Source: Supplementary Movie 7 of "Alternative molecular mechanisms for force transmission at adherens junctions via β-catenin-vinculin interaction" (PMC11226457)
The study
The authors ask how mechanical force passes between neighbouring epithelial cells at adherens junctions, and what the proteins α-catenin, β-catenin and vinculin each contribute. They use cultured MDCK (dog kidney) cell monolayers.

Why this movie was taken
It is the laser-cutting test of junction tension. A UV laser cuts a 2–3 µm line across one cell-cell junction (350 ms exposure), and the positions of the two cut edges are tracked over time as a read-out of tension. Green is ZO-1 fused to mEmerald, which marks cell-cell junctions. Three panels, labelled in the frames: left, MDCK wt (normal cells); middle, MDCK a-catKD (α-catenin knockdown); right, MDCK a-catKD+T12 (knockdown cells expressing vinculin T12, a constitutively active vinculin mutant). According to the legend, cells also received vinculin or vinculin T12. Laser scanning confocal, one image every 2 s; printed clock 0 to 30 s. The exact moment of the cut relative to the clock is not stated. No scale bar is given.

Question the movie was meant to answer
What do the cut edges of a junction do after the laser cut, and does this differ between the three conditions?

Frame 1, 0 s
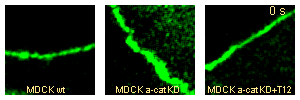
Each line is a contact between two epithelial cells, where actomyosin in both neighbours pulls on a shared belt of adhesions. In MDCK cells E-cadherin normally holds the membranes together, β-catenin binds its tail, and α-catenin links β-catenin to actin; under load α-catenin opens and recruits vinculin, which adds further actin attachment. Knockdown should weaken that link, and the T12 panel asks whether vinculin that cannot fold shut can carry force when α-catenin is scarce, perhaps through β-catenin. ZO-1, a tight-junction scaffold just apical to the adherens belt, serves here as the position marker. Cutting a junction under tension should make its ends spring apart, with initial speed reflecting tension divided by local drag.

At 0 s none of the three junctions shows a clear cut. The wild-type contact is a thin, gently curved, slightly beaded line, and the T12 contact is thin and nearly straight, as expected if it is pulled taut. The knockdown contact is thicker, stepped and pinched in places, which would fit a slack junction, although these pinches could be uneven ZO-1 rather than damage. Shape alone does not measure tension, and differing reporter expression, suggested by the diffuse signal in one knockdown neighbour, could also thicken the line.

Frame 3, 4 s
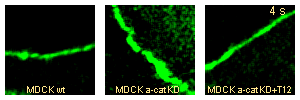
None of the three junctions has recoiled yet, so the cells still appear to hold a steady balance of pull along each contact, and these seconds serve as a baseline. The wild-type junction keeps its shape and its ZO-1 beads stay in place. The T12 junction thins at one point at 2 s but is continuous again by 4 s. A severed, loaded junction would be expected to keep opening, so this is more likely momentary noise in a sparse ZO-1 signal than a break that resealed.

In the α-catenin knockdown, the existing pinch midway along the contact has become a narrow dark break in ZO-1 by 4 s, while the segments on either side have barely moved. It could be a patchy ZO-1 belt, or possibly the start of a cut in a junction with little stored tension. ZO-1 loss alone cannot show that the actomyosin belt is severed; sustained widening would be stronger evidence.

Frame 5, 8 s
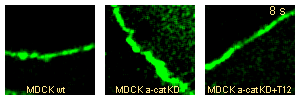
All three junctions still hold their mechanical balance through 8 s. No pair of ends separates, so none shows the recoil expected of a severed contact under load.

In the α-catenin knockdown, ZO-1 again bridges the midway break by 6 s and stays thinly joined at 8 s, while the other pinch, further up the contact, opens at 6 s and rejoins by 8 s. The earlier suggestion that the midway break might be the start of a cut now looks unlikely. More probably these are places where the tight-junction belt is sparse, or kinks slightly out of the focal plane, so the signal flickers around the detection limit.

The T12 contact also has a ZO-1-poor middle stretch, beaded at 6 s and faint at 8 s, but its path stays nearly straight. The wild-type beads keep their spacing. This steadiness gives a baseline for any later recoil, but it cannot rank tension: balanced contacts can be still whether pulled hard or weakly.

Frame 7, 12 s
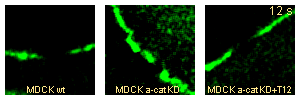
The laser severs the ZO-1 belt of all three contacts between 10 and 12 s; if the cortex beneath was cut too, the force path along each junction is interrupted. At 10 s each ZO-1 line is still continuous. In the α-catenin knockdown the break falls in the thick stretch beyond the midway pinch, so the earlier flickering breaks were not the cut.

By 12 s the wild-type and T12 gaps are similar, and each is about two and a half to three times the knockdown gap if the panels share a scale. Taken as recoil, that ranking would mean less stored tension without α-catenin and restored load-bearing with active vinculin.

The surviving ZO-1 says less. In wild type, landmarks on both sides have moved outward only slightly, together about a twentieth of the gap; those in T12 and the knockdown have not clearly left their pre-cut positions. The remaining stumps carry no piled-up ZO-1 either, so most of each first gap is probably ZO-1 that the laser destroyed or bleached. Movement of surviving landmarks is therefore the better test, and very fast, local recoil within this 2 s interval would be unresolved.

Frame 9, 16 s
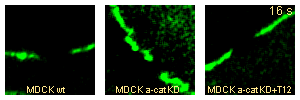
The severed wild-type and T12 junctions now change little, so most of their visible gap had already appeared by 12 s. The wild-type gap widens modestly, partly because faint ZO-1 at its tips thins out, but landmarks on both sides also creep away from the cut, which is real, slow retraction. The T12 ends barely move and their stumps stay straight, as if pull and resistance have already rebalanced.

The α-catenin knockdown behaves differently: its gap widens by about a quarter to a third between 12 and 16 s. Its upper stump draws back and compacts into a knob, its lower stump loses the part nearest the cut, and the thick ZO-1 segment behind the midway pinch begins to shift away as well. Because that segment moves too, tip reshaping does not explain everything, so this junction probably does carry some tension. Its gap is still the smallest, roughly half of the others.

The timing could mean that well-loaded junctions finish their recoil within the first interval while the knockdown relaxes slowly, perhaps against higher local drag. The gap sizes still fit T12 restoring tension, but laser damage to ZO-1 remains part of each gap.

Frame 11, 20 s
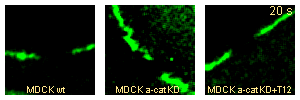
The wild-type and T12 junctions have nearly reached a new mechanical balance eight to ten seconds after severing: their ends neither spread measurably nor draw back together. In wild type the bright ZO-1 bead that had been creeping from the cut now holds its place, and only the faint tips flicker. The T12 stumps also stay put and straight. Probably the remaining pull of the cortex is now matched by resistance from the attached membranes and neighbouring cells. There is no sign of the junction being rebuilt across any gap.

The α-catenin knockdown has not settled. Its gap, still the smallest, widens by about another tenth between 16 and 20 s, and the ZO-1 segment behind the pinch keeps shifting away from the cut. The upper knob becomes smaller and thinner, and the pinches behind it break and rejoin as they did before the cut, so the knob's shape is poor evidence for tension; the steady shift of the stump is better. A slow creep of this kind could be a weakly loaded belt relaxing against high drag, but the frames cannot show how fast any junction first recoiled.

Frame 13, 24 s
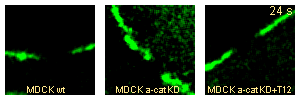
The wild-type and T12 junctions stay in their new mechanical balance, now at least 12 s after the cut. The bright ZO-1 bead beside the wild-type cut holds its position, and both T12 stumps keep their line. Only the faint tips vary, including a slight extension of the lower T12 tip that is too small to count as regrowth or closure.

In the α-catenin knockdown, the gap continues to widen by about a seventh, chiefly because the upper tip moves further from the cut. The knob on that stump separates from the thicker ZO-1 segment behind it at 22 s, then rejoins by 24 s and is bulkier again. Those shape changes probably reflect patchy or slightly out-of-focus ZO-1 rather than contraction, but the retreat continues through them.

The knockdown gap is now about half the wild-type gap and three-fifths of the T12 gap. The contrast is shrinking because the knockdown still creeps while the others hold. This could still fit lower tension without α-catenin, released slowly, but one junction per condition and unmeasured drag leave it a comparison, not a measurement.

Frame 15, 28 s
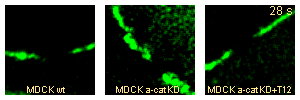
All three cut junctions change little from 24 to 28 s, at least 16 s after severing. The wild-type ZO-1 bead and the T12 stumps keep their places. A faint speck beyond one wild-type tip and a slight lengthening of the upper T12 tip are no larger than earlier flicker, so neither shows closure. In the α-catenin knockdown the widening has slowed almost to a stop, with the gap well over half again as wide as at 12 s. Its upper pinch is joined at 26 s and open again at 28 s, as it was at times before the cut.

The long plateau in wild type and T12 suggests that stretched cortex and neighbouring cells hold the ends elastically. If so, final opening reflects released tension divided by local stiffness, whereas the time taken to get there reflects drag divided by stiffness. The slower approach in the knockdown could therefore mean a softer or more viscous surround, and gap size alone cannot give its tension. The diffuse ZO-1 signal in the knockdown neighbour persists, about a quarter dimmer than before the cut after a gradual fade that the T12 neighbour shares. That looks like imaging bleaching and argues against gross leakage, though subtler damage remains possible.

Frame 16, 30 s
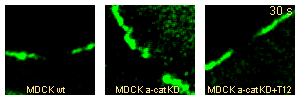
The wild-type and T12 junctions end the movie in mechanical balance, with no rebuilding across any gap 18 s or more after the cut. The wild-type bead and the T12 stumps hold their places. In the α-catenin knockdown, the gap widens again by roughly a sixth as the upper tip loses a faint tail and rounds up, while the pinch further up rejoins. Part of that step is tip shape, but it continues the retreat of the stump and of the ZO-1 segment behind it, so this junction has not clearly settled.

Across the movie, the wild-type and T12 gaps appear almost fully within one 2 s interval and then plateau, whereas the knockdown gap nearly doubles afterwards. It stays the smallest, ending at about two-thirds of the others. The early difference fits junctions holding less tension when α-catenin is scarce, and active vinculin restoring much of it. The surviving ZO-1 landmarks do not support that ranking: after the cut they move about as far in the knockdown as in wild type, and least in T12. T12 might link actin to β-catenin directly or reinforce residual α-catenin; ZO-1 cannot distinguish these. One cut per condition, with the fastest recoil unresolved, makes this an illustration rather than proof.

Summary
Epithelial neighbours pull on each shared contact through actomyosin, which α-catenin couples to the cadherin–β-catenin complex. Cutting a contact under load lets its ends retract until drag and the surrounding cortex stop them. From 0 to 10 s all three ZO-1 belts kept their paths, consistent with balanced forces, although the knockdown belt was thick, stepped and intermittently broken. Between 10 and 12 s the laser severed all three. The wild-type and T12 gaps appeared almost fully within that interval and then changed little. The knockdown gap began at a little over a third of their size.

The knockdown junction then opened slowly. Its upper stump, the ZO-1 segment behind it and, less, its lower stump crept away from the cut, nearly doubling the gap by 30 s, with a pause from 24 to 28 s. The two sides moved in opposite directions, so this is not stage drift. The gap still ended at about two-thirds of the others. No junction rebuilt across its gap by 30 s.

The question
The cut ends separate in all three conditions, and the movie answers the comparison partly. At 12 and 16 s the wild-type and T12 gaps are similar and the knockdown gap is clearly smaller, which fits weaker tension without much α-catenin and restoration by active vinculin. The contrast shrinks as the knockdown creeps. Much of each first gap is probably not recoil: at 12 s wild-type landmarks had moved by only about a twentieth of the gap and the others not measurably, and the missing ZO-1 accounts for the whole opening. Weak laser exposure can bleach without rupturing the cytoskeleton [PMC10366990], and in the paper's FRAP movie bleaching vinculin leaves a similar-looking dark gap in a junction. By 30 s landmarks had moved about as far in the knockdown as in wild type, and least in T12. One junction per condition, no scale bar and unresolved initial recoil prevent a tension ranking. Recoil is also not a pure read-out of junctional load: in frog embryos, excess anillin raised junctional vinculin yet reduced recoil, apparently because medial-apical actomyosin also pulls [PMC6424563].

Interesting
First, the knockdown stump creeps from 12 s onward, and the ZO-1 segment behind its tip shifts with it. A slack, kinked belt may be folding up, or local drag may be higher. I am confident of the movement, but not of its cause. Millisecond imaging with viscoelastic fits, plus myosin inhibition, would test this.

Second, the wild-type and T12 stumps stay in line instead of swinging or splitting sideways, as some cut junctions do in frog embryos [PMC6424563]. Lateral membranes and deeper adhesions may still hold the neighbours together beneath the cut, or the cortex may not be fully severed. I am confident of the geometry and speculative about the cause. Membrane and E-cadherin markers imaged in depth, with a bleach-only control using ZO-1, would show what was severed.

Third, ZO-1 is thick and uneven in the knockdown but thin and nearly straight with T12. Junctional pulling may organise the tight-junction belt. Confidence is low, with one contact each, unknown reporter levels and a knockdown signal so saturated that its width is exaggerated. Width and straightness could be measured across many uncut junctions, matched for expression, with and without myosin inhibition.

